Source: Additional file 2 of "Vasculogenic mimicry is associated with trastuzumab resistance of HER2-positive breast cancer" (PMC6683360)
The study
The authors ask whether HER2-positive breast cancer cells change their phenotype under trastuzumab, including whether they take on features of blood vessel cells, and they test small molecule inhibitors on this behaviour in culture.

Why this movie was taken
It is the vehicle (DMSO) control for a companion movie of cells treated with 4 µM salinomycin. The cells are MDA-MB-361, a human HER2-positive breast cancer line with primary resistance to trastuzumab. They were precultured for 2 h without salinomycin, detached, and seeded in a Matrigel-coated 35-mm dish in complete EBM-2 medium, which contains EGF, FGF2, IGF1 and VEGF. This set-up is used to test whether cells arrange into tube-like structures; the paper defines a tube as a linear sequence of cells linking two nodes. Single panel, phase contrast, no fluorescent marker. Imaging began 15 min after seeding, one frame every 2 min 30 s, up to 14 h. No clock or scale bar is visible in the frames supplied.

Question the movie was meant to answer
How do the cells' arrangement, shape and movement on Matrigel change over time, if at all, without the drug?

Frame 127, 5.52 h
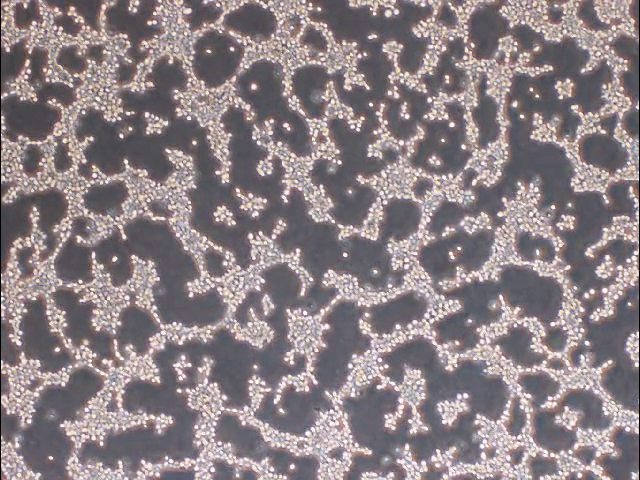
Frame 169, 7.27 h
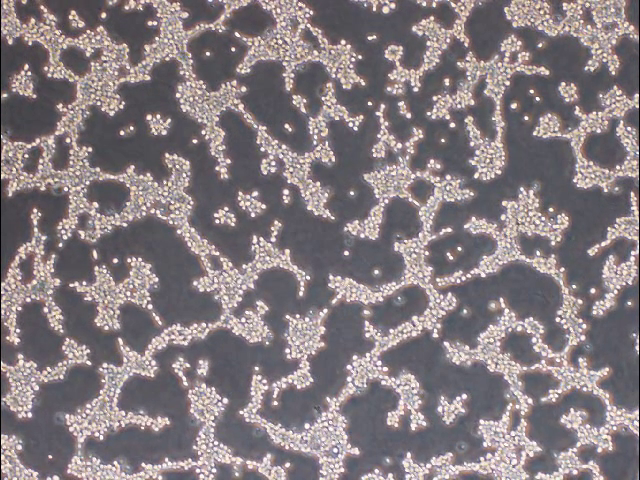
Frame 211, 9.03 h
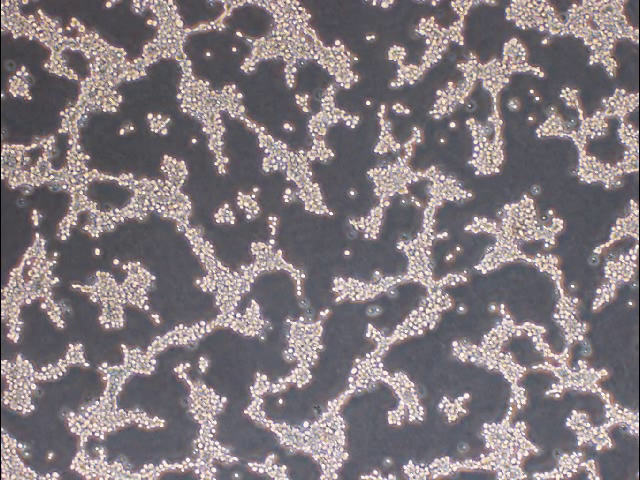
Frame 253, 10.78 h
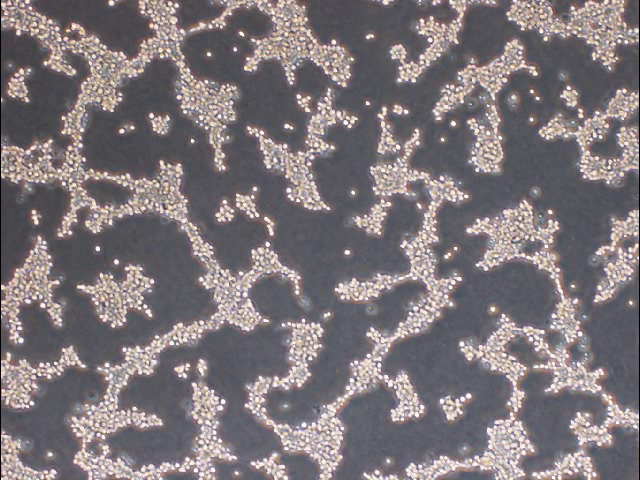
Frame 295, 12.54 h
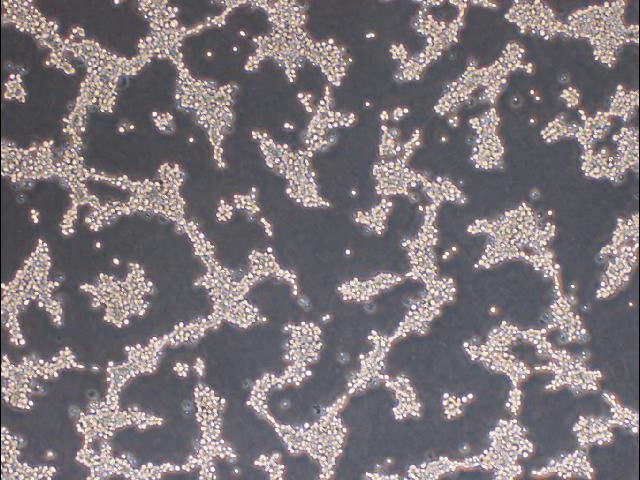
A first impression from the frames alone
Small enclosed gaps close while a large neighbouring gap stays open or grows, suggesting a critical gap size or a switch when outside pull is lost. Seen: the small opening in the branched cluster narrows to a slit by about 8 h and is almost gone by 14 h. The ring opening stays wide until about 8 h, then fills over the following hours. The adjacent large gap does not close. The notes describe the ring filling but not this divergence. Established: in dewetting films and punctured epithelia, whether a hole grows or closes can depend on its width relative to layer thickness and on edge tension. Inference: cells round a small gap may win by curvature-driven closure. Alternatively, gaps reverse once the surrounding cells lose outside links that held them open; the late ring closure, after many links have failed, allows this.

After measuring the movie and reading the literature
Small gaps shrink while bigger gaps widen
In one filmed field of breast cancer cells gathering into a net on a gel, most small holes shrank and most large holes widened until their walls broke, but several holes changed direction, so there is no fixed size that decides it.

What could not be shown comes first. There is no second untreated movie, no force was measured, and the field-wide test of link loss found no support and had no positive control. A fixed critical size came out against.

When MDA-MB-361 cells settle on Matrigel they gather into a net. The first reader saw two small openings closing beside a large gap that did not, and proposed a critical size or a loss of outside pull.

The examples need correction. The opening in the branched cluster peaked at about 827 px2 and fell to 152 by the end; at 8 h it was still a wide oval. The ring grew to about 1,155 px2 near 6.5 h, shrank from about 7.3 h and was pinched into pockets, with debris in one. Neither closed fully. The large gap was already part of an open region by frame 150, so it is not a fair comparison.

Across all enclosed gaps in this field a trend remains: below 450 px2, 89 of 121 gap-intervals shrank; above 1,000 px2, 35 of 43 grew. It held at three thresholds with absorbed neighbours excluded. Of 71 gaps at frame 96, 18 closed, all at or below 385 px2; 50 ended by breaching into another gap or the edge, the main fate, which the finding left out.

Much limits this. Gaps are counted repeatedly, only four of eight start times reach p<0.05, and within narrow size bands area hardly matters while time and neighbour number do. Four of 11 growing gaps ended at only 133-253 px2, whereas three that had reached 802-1,155 px2 shrank. Size is therefore a bias, not a switch.

In the single salinomycin movie the trend is absent (rho -0.05); there gaps of 1,500-2,500 px2 even shrank. Treated cells move less (paper), so this does not identify a force. Link loss fits the ring, whose neighbouring gaps fell from four to one around its reversal, but that is one case.

I commit to size-biased coarsening of a gathering cell net in this field (0.65); the cause is inferred. Fig. 7d of the source shows stills, but the passages read do not analyse gaps. The nearest paper, an endothelial simulation, already reports that smaller lacunae shrink and disappear, and endothelial time-lapses report lacunae merging and smaller ones closing. What is left as new is the measurement in tumour cells and its absence in one drug-treated movie.

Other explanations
1. Switch to closure on loss of outside links (0.25 as a contributor). For: the ring's neighbouring gaps went from 3-4 (frames 96-132) to 2 (144-156) to 1 (168) as it reversed, one case; mid-sized and large gaps with more neighbours grew more. Against: whole-field, mid-sized gaps after a neighbour merge had median -0.09 px (n=18) against -0.22 without (n=32), p=0.56; all sizes p=0.07, in the opposite direction to the idea (-0.11 after merging, -0.65 without). Weak evidence: small test, no positive control, Voronoi neighbours stand in for physical links.
2. Foam-like rule by side count (0.15). For: median area change is negative at 1-4 neighbours, positive at 5 or more. Against: partial 0.14 for neighbours, 0.37 for area; walls are wide (median 21 px).
3. Filling by dead cells or debris (0.3 for the last stage of the two named openings). For: grey material in the slit from frame 156 and in a ring pocket late. Against: rims move inward in both while much of the floor is clear. Not tested for the other small gaps.
4. Segmentation or halo bias, or hidden merging (0.15). For: phase halos can speed the final loss of small gaps; this was not corrected. Against: three thresholds, absorbed neighbours excluded, no trend in the other movie with the same code.
5. Size standing in for time (0.15). For: large gaps shift from +1.72 px (frame 96, n=5) to about 0 (frame 186, n=3). Against: small and large gaps differ at the same start time from frame 96 to 168.

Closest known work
PMC2528254 (opened, keyword passages) is nearest: its endothelial simulation says 'smaller lacunae shrink and disappear, while larger lacunae subdivide', and that endothelial lacunae slowly enlarge. Same: size-dependent fate. Differs: simulated endothelial cells; large gaps subdivide instead of breaching.
PMC12074657 (opened, keyword passages): endothelial cells on Matrigel; lacunae merge and smaller ones close while mean area rises. Same: both routes, in phase-contrast time-lapse. Differs: endothelial cells; no sign change with size in the passages read.
PMC6458407 (opened, keyword passages): simulated membrane pores above a critical radius grow and smaller ones close; cites Ilton et al. for polymer films. Same: the proposed rule. Differs: no cells.
PMC10008632 (opened, keyword passages): contraction opens holes in smooth muscle sheets; small-hole closure not seen in the passages read.
PMC4309897 and PMC4510701: not opened, search openings only; epithelial gap closure by tension and geometry.
Left as new: the measurement in tumour cells, with a median sign change near 700-1,000 px2 and its absence in one salinomycin movie.

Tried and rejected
First segmentation failed at frame edges because of the dark border; a second over-filled small gaps; a smoothed-intensity mask with cropped borders was used instead. A check stopped before finishing; a check gave no output. Fixed-window free area for the slit barely fell (958 px at frame 132, 796 at 330) and disagrees with the tracked area; outside gap space enters that window. Rim width: no effect (rho -0.09; partial -0.05). Link loss as a field-wide trigger: no support. Fixed critical size: contradicted by the ring and slit growing before shrinking, and by overlapping sizes of growers and shrinkers.

